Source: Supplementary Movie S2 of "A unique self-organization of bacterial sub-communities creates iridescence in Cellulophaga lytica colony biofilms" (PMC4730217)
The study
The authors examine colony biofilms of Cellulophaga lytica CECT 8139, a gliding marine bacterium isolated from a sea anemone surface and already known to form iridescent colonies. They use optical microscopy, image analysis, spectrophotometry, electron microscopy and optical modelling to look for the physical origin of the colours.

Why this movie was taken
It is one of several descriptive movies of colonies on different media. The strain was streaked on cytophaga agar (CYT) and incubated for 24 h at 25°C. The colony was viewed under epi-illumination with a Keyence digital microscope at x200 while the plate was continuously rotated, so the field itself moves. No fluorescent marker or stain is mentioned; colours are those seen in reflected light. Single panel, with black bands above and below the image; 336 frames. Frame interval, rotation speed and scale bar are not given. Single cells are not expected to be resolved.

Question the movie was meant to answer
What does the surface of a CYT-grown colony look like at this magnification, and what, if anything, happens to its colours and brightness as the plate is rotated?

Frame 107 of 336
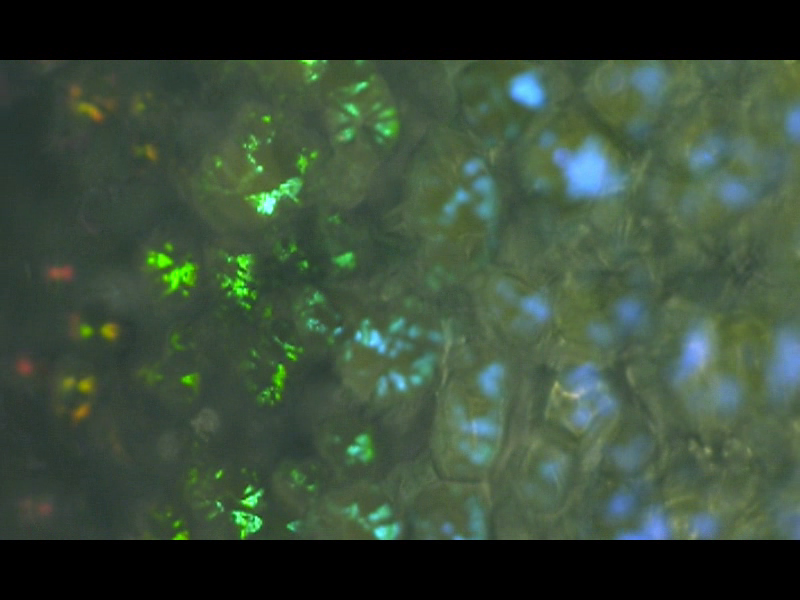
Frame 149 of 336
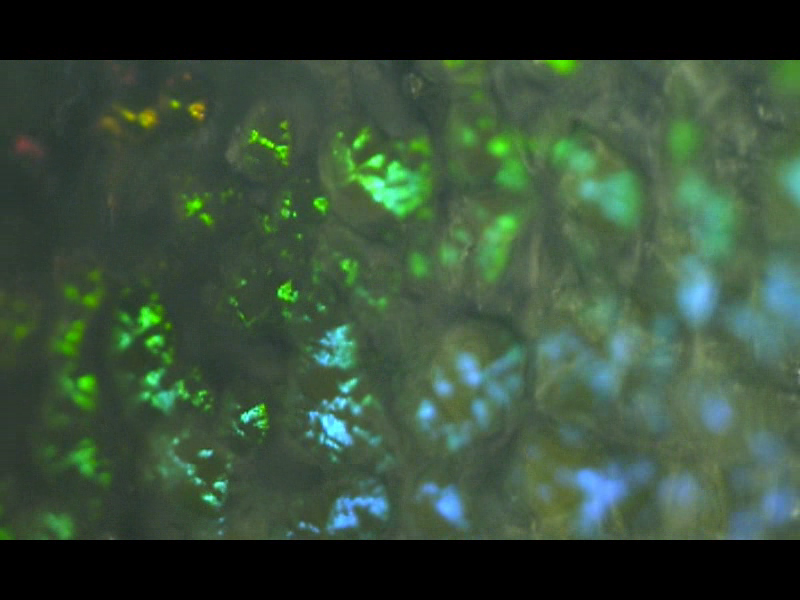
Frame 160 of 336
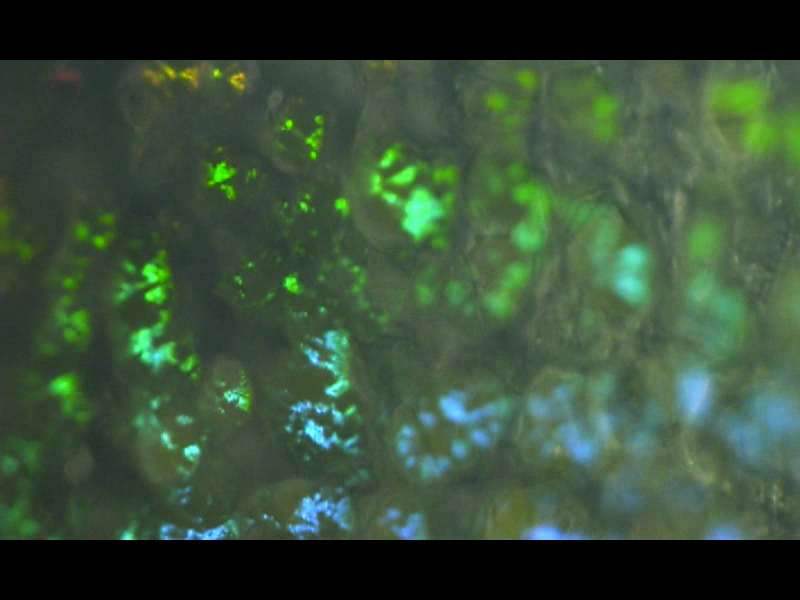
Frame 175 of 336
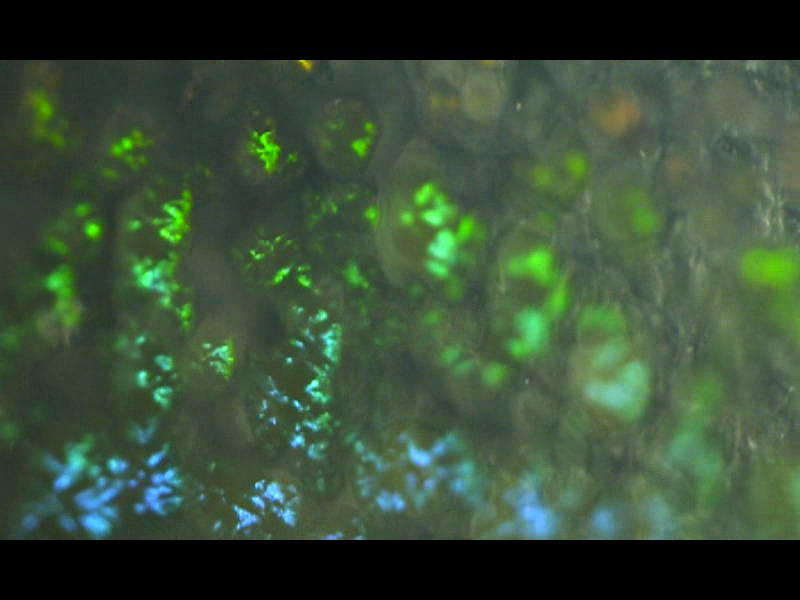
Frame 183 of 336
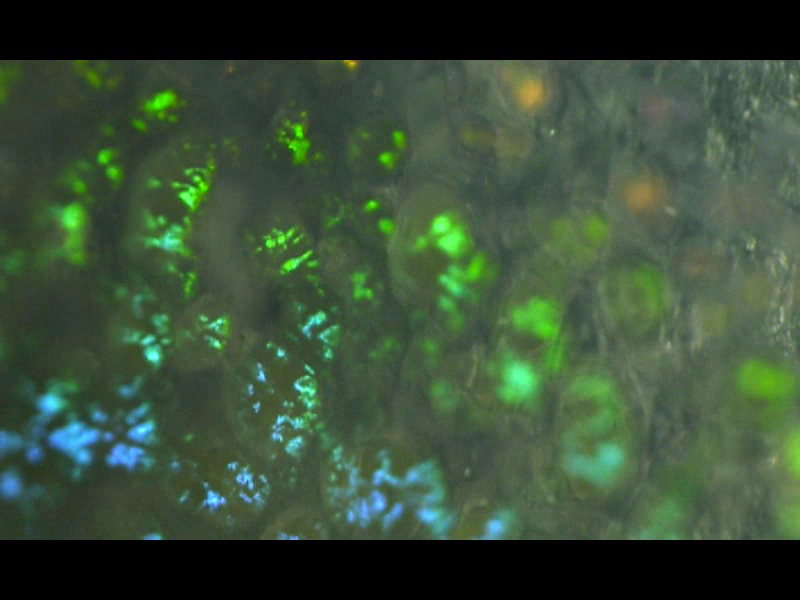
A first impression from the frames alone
Compartment size and internal complexity seem to rise from the red end toward the blue end. Seen: red, orange and yellow compartments are small and round and mostly show one or two lobes (86 to 115, 220 to 249), green ones are larger, and cyan and blue ones near the turning point are larger still and hold many spots, dashes or spokes. The difference appears on both sides of the field, so focus alone is unlikely to create it. Inference: the hue order may be a developmental order, with young domains holding one simple aligned unit and older, larger ones breaking into many packs while cell spacing or width decreases. This links hue to growth state, which the notes do not do.

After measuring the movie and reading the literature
Colony colour follows position; size link is weak
At one edge of an iridescent bacterial colony the reflected colour runs from red outside to blue inside, and the reddest and yellowest domains are smaller than the green and cyan ones, but colour tracks position far better than size and nothing here shows domains growing from red to blue.

No test here follows a domain through growth, and outlines were not drawn blind to colour. The claim that small red domains grow, subdivide and turn blue is therefore untested.

What is seen is a map. At the one colony edge filmed, red and orange domains lie outside, green further in, cyan and blue further in still. Across 52 sites, hue and position correlate at -0.95. The map turns with the plate: 18 sites measured at least three times have a median hue spread of 8 degrees, against 59 between sites, although 5 of the 18 vary by 19 or more.

Size changes along the same axis. Over the 52 sites hue and diameter correlate at 0.62; six orange-yellow domains have a median of 53 pixels, 19 green ones 74, seven cyan-blue ones 105 and five of the bluest 69. The two red sites show lobes but no outline. From cyan onward there is no trend (17 sites). Automated clusters give a weak 0.21 to 0.27 and, in the sharp strip, are flat from green to blue. The safe statement is that the red and yellow end is smaller. Lobe number follows size, not hue, once size is fixed.

After position is removed, larger domains remain bluer (0.48, 52 sites), and rims were redder than cores in 46 of 55 outlines, many of them repeat views; the difference shrinks to 6-9 degrees after an intensity correction. Against this, in movie S5 the largest of seven domes is the greenest and only three of seven have clearly bluer cores at the end. Movies S1, S3 and S5 give size-hue correlations of -0.09, 0.15 and 0.03. S5 also shows the same domes changing from green to blue with light angle alone, so hue is no clock of size or age.

Figure 2f and Dataset S4 panel D show the same order of units, with speckle sizes but no hue-size relation. The nearest paper opened, on another C. lytica strain, reports the same outward order and wider cells in red regions, with banding likely due to temporal differences in cell form. What is left as new is a modest, uncertain size-hue relation at one edge. Blind outlines at matched edge distance, thickness, and fixed-angle time-lapse would test it.

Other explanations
1. Small red domains grow, subdivide and turn blue: about 0.15. For: red and yellow domains are small; the edge is presumably younger. Against: 0 domains followed over growth; no size trend above hue 150 (n=17); green and cyan occur inside one domain; S5 domes run the other way.
2. Position confound, with the residual size effect due to non-blind outlines or imperfect edge distance: about 0.45. For: position explains 92% of hue; S1, S3 and S5 give little. Against: residual rho 0.48 and automated clusters of the same sign, though the latter are not position-corrected.
3. A real extra effect of domain size or height: about 0.2. For: residual rho; redder rims in 46 of 55 outlines. Against: S5 cores are bluer in only 3 of 5 measurable domes at frame 1 (1 tie, 1 opposite), and 3 of 7 by more than 1 degree at frame 188, with one opposite by 11.
4. Light and surface angle on domed domains as a contributor: about 0.3. For: S5 light angle changes hue by about 90 degrees at constant size. Against: hue largely stays with the site during rotation.
5. Focus or saturation as the whole cause: under 0.1; likely for low lobe counts in the bluest domains. Rivals overlap, so numbers need not sum to 1.

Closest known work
Nearest: PMC10425352 (opened, passages): C. lytica DSM 7489; same blue-green-red order outward, wider cells in red than green regions, banding attributed as a likely consequence of temporal differences in cell morphology from local environment. Left as new: only the compartment size vs hue measurement, at one edge of strain CECT 8139.
PMC3531331 (opened, passages): C. lytica; glitter centres form at edges with layer stacking, several layers seemed needed for red. No red-to-blue growth of one unit in the passages read; C. baltica turning from red at 24 h to green and red at 48-72 h is given as data not shown.
PMC9131120 (opened, passages): Flavobacterium IR1; hue follows lattice constant, which changes with colony age; colour varies at the young edge. Other species, no size-to-hue test in passages read.
PMC7276552, PMC12376047, PMC7784876: search result only, not opened.

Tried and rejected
Raw registrations gave 309 and 305 degrees because lobes keep a lab-fixed orientation; rescaled (a check did not print its last steps). The slit composite confirms hue strata but smears the centre. The first core-rim estimate, -18.9 degrees, fell to 6-9 with an intensity covariate. My earlier wording that size rises and falls toward blue, and that the size effect is likely, is narrowed: automated extents do not confirm the fall and S5 domes oppose the size effect.

